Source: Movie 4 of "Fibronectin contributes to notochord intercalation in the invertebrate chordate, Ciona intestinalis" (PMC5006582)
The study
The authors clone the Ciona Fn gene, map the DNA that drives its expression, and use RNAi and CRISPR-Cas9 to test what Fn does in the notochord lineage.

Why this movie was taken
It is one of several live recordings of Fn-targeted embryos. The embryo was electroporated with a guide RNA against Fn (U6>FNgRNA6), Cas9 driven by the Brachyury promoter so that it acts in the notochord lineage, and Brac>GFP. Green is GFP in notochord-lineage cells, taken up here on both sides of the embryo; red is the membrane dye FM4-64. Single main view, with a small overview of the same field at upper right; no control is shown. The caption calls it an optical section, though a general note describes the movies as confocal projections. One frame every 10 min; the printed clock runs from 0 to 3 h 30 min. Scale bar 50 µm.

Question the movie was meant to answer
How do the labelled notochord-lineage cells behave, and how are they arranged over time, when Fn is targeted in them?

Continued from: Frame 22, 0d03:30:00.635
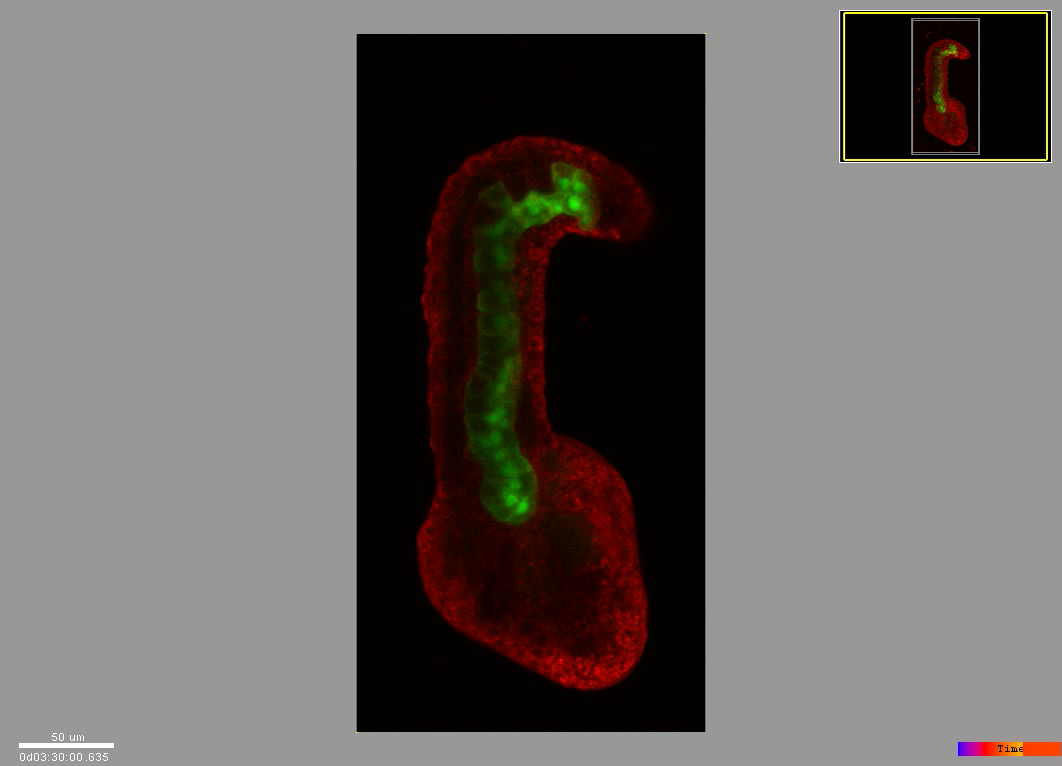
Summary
Notochord cells normally build the tail's rod by crawling between neighbours until a broad plate becomes a single-file column. Here the labelled cells begin as a broad mass about 60 µm wide (0:00–0:30). From 0:40 to 2:00 they converge and extend: the array narrows to about 33 µm and lengthens from about 92 to 148 µm. Its front stays near the trunk-tail waist while its rear advances with the growing tail. By 2:40 GFP-bright spots, probably nuclei, line up near the middle of the array; by 3:10 the rear half of the main column is notched like stacked coins, about 24 µm wide, though its segments look too long to be single cells. Meanwhile the tail tip curls to nearly a right angle. By 3:30 reshaping has slowed, with cells still apparently paired or wedged near the trunk and a side-by-side cluster beyond the bend. Intercalation is the best explanation, though single cells were not tracked, rotation of the embryo could add to the narrowing, and epidermis and other tissues probably help lengthen the tail.

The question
Partly. The Fn-targeted notochord lineage still converges and extends, and its cells line up over much of the tail (0:40, 2:00, 2:40), so targeting here does not abolish intercalation. Whether any stretch reaches true single file is unproven, because a dim strip runs beside the spots even in the rear. The final arrangement is uneven: at 3:10 and 3:30 the rear column is the most regular part, but cells near the trunk zigzag beside dim compartments, and tip cells diverge across a dark notch and remain clustered. That fits local misalignment or incomplete intercalation. It cannot be assigned to Fn loss, because there is no control, genotype or Fn staining, mutation is probably mosaic, and Fn may persist or come from other tissues. Recording stops before late recovery could be excluded, and unlabelled cells or focal plane could exaggerate gaps.

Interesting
1. Both ends of the array stay less ordered than the region between. In the related ascidian *Ascidiella* the most anterior cells finish intercalating first (PMC8718802), so a lagging front may be unusual. Intercalation may be regionally timed, or Fn loss patchy. The pattern is fairly clear; its cause is unknown. Longer recordings beside Cas9 controls with a non-targeting guide, followed by Fn staining, would test this.

2. The bright tip group starts as a faint patch (0:00), is dimly linked to the array along one flank by 0:30, and later diverges at the bend beside a notch containing unlabelled cells. It may be B-lineage notochord that aligns poorly with A-lineage cells, or aligned cells whose unlabelled neighbours are unseen. Confidence in the divergence is moderate, in lineage identity low. Separate A- and B-lineage labels with full three-dimensional stacks would decide.

3. The front of the column, fairly straight at 2:40, is gently kinked by 3:30 while its end remains beside the waist. The rod may be buckling as it extends against the trunk, or wedge-shaped cells may bend it. Confidence is low, since rotation could contribute. Laser cuts ahead of the column should relax a buckle; three-dimensional segmentation would reveal wedging.

